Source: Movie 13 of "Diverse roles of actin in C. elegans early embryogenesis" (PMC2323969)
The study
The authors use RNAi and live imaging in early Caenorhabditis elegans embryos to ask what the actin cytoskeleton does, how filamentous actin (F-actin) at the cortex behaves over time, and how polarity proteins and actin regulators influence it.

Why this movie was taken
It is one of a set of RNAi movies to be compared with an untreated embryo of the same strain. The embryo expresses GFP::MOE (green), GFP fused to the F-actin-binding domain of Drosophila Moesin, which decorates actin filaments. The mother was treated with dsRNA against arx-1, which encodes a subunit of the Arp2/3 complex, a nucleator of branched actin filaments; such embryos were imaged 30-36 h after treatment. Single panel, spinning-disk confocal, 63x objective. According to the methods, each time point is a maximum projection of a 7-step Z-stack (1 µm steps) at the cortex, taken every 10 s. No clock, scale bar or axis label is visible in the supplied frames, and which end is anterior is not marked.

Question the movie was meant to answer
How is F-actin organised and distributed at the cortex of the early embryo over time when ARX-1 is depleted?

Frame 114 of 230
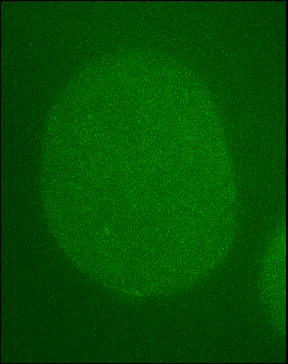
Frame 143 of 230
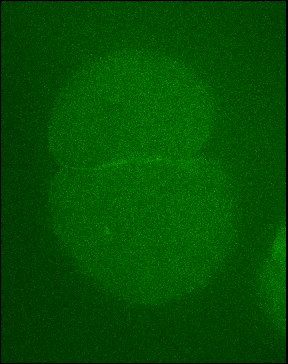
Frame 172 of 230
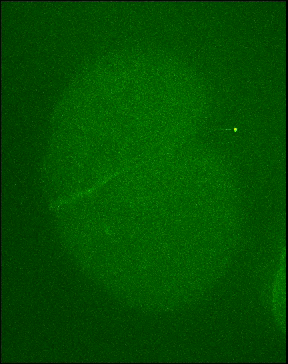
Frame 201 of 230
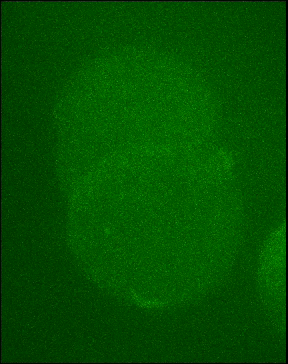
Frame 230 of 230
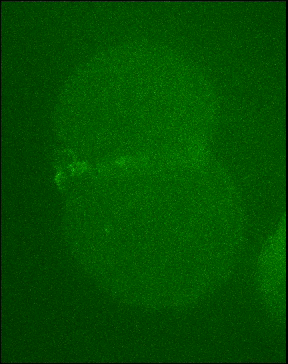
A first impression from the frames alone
F-actin and bulging seem to switch from one end of the daughters' contact to the other as the contact swings. Seen: GFP::MOE is strongest at one notch around frames 144-151, at the opposite notch in 158-177, back at the first side in 190-203, and at the second side again in 210-230. The contact tilts over the same period. The earlier notes treat the bulges and the swinging separately. Established: elsewhere, unbalanced cortical contractility combined with blebs that release pressure can make dividing cells oscillate in shape. Inference: with branched actin depleted, the weakened cortex may alternate between contraction and pressure release at the two ends, which would explain both the swing and the bulges. Caution: there are only about two cycles, weak signals sometimes appear at both ends, and these frames are sampled about every 60 s.

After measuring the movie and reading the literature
Bulges, not actin, trade sides between two cells
In one worm embryo treated to reduce a branched-actin factor, the outline beside the two-cell contact tends to swell on one side as it shrinks on the other, which three comparison embryos did not show, but the actin signal itself does not alternate and the cause is untested.

After the first cleavage of this arx-1(RNAi) embryo, the surfaces of both daughters bulge beside their contact from about frame 136 to the end. The bulges swell dim and later gain a bright F-actin rim. No such rimmed bulges appear in 24 sampled frames each of the untreated, par-1 and nmy-2 movies; par-6 has one transient bulge.

The finding joins three things that behave differently. First, F-actin does not switch ends. Over 88 frames the two ends are uncorrelated (r = -0.02), although synthetic alternation on the reader's schedule would have given about -0.5, and both ends are bright together as often as chance predicts (22 of 88 frames against 22.0). Only three of the four claimed windows have the claimed sign.

Second, the outline does trade sides. The left and right edges at the contact are anti-correlated, r = -0.56 overall and -0.46 for the fast component, in both halves of the series. Rows away from the contact do not do this, so it is not sideways drift, and none of three measured controls does (fast component -0.02, +0.69, -0.04). The strength is moderate: 4-9% of time-shifted comparisons are as negative, the measure was chosen after seeing the movie, and by eye bulges at the two ends sometimes coexist. The reader's timetable fits the bulges in only two of four windows.

Third, the contact does not swing back and forth. It makes one tilt, to about 26 degrees at frame 175, without reversing. It also domes from the larger cell into the smaller, from about 3 to 36 pixels, and relaxes. Wild-type AB bulges into P1 and flattens again in the same way through higher actomyosin tension, peaking at 8 minutes; here the peak is near 10 minutes. I infer that the tilt is largely this curvature made lopsided by a large left bulge.

Blebs that start actin-free and then recruit actin follow Arp3 loss in T cells, and tension-releasing blebs are known in C. elegans mutants with excess myosin. Uncoupled actin with coupled shape would fit pressure moving between bulges better than alternating contraction, but pressure, myosin, membrane identity and ARX-1 as the cause are all untested in one embryo.

The source paper shows arx-1(RNAi) only around the first division, called as in wild type, and neither Figure 3 nor Figure 4 covers this. What is left as new is the opposite-end trade-off of bulging, seen in one embryo.

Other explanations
A. Independent bulges whose outline anti-correlation is chance or slow trends (about 30%). For: actin ends independent (r=-0.02; 22 of 88 joint frames vs 22.0 expected); moderate null fractions; raw r drops from -0.56 to -0.36 after removing time. Against: fast component is negative in both halves and without 190-210; controls do not show it.
B. Reader's full model, alternating contraction and pressure release driving both swing and bulges (about 10%). For: angle follows actin difference in 143-184 (r=0.54). Against: actin does not alternate; relation reverses (-0.25); one tilt excursion; angle vs bulge difference only 0.27.
C. Rolling or tilt of the contact in the 7 µm projection shifting the apparent outline (about 5% as sole cause; may contribute). For: contact becomes a broad band about 183-207. Against: rimmed bulges, stationary speck, no alternation off the contact.
D. Normal late two-cell cortical activity (contributory). For: untreated, par-6 and par-1 contact actin also rises late and unevenly. Against: bulging precedes it, from about 136-146.

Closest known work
Nearest: PMC3254656 (opened): wild-type two-cell contact is flat, curves from AB into P1 (max 3.4 µm at 8 min), then flattens, through actomyosin tension in AB. Same: direction and rise/fall. Different: lopsided here, with bulges that trade sides, in arx-1(RNAi); arx was not in the passages returned.
PMC7028084 (opened by passages): Arp3 knockdown in T cells lowers cortical tension and gives blebs first actin-free, then recruiting actin. Same: nucleator and bleb cycle. Different: migrating cells, no two-sided coupling.
PMC7279410 (opened by passages): review citing C. elegans mutants with excess anterior myosin where blebs release tension and shift the furrow; Arp2/3 tempers CYK-1. Different: zygote cytokinesis.
PMC8484649 (opened): no match for bleb or Arp2/3.
Leads recalled, not found in the open search: C. elegans arx blebbing papers; shape oscillation with polar blebs in cultured dividing cells.
Left as new: opposite-end trade-off of bulging beside a two-cell contact, in one embryo.

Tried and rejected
My first draft said there was no trade-off; the outline test, run afterwards, went against that and the verdict was changed. Rejected methods: Otsu outline with hull concavity and radial-gradient outlines, which leaked or cut off a cell. An explicit shift correction gave band-passed r=-0.55, but it adds the same term with opposite signs to both sides and so exaggerates the correlation; not relied on. A check masks took in neighbours or background for arx-1, cdc-42 and partly par-6; only untreated, nmy-2 and par-1 used. There, smoothed angle ranges were 7.4, 15.5 and 6.5 deg vs about 24 for arx-1. Untreated actin dominance also flipped sides (4 sign changes; detrended L-R r=-0.09), so side flips in actin are not specific to arx-1. Lagged actin correlations of 0.5-0.6 at 18-24 frames, and L-R autocorrelation of about -0.5 at 27-42 and +0.5 near 51 frames, rest on fewer than two cycles and establish no period.

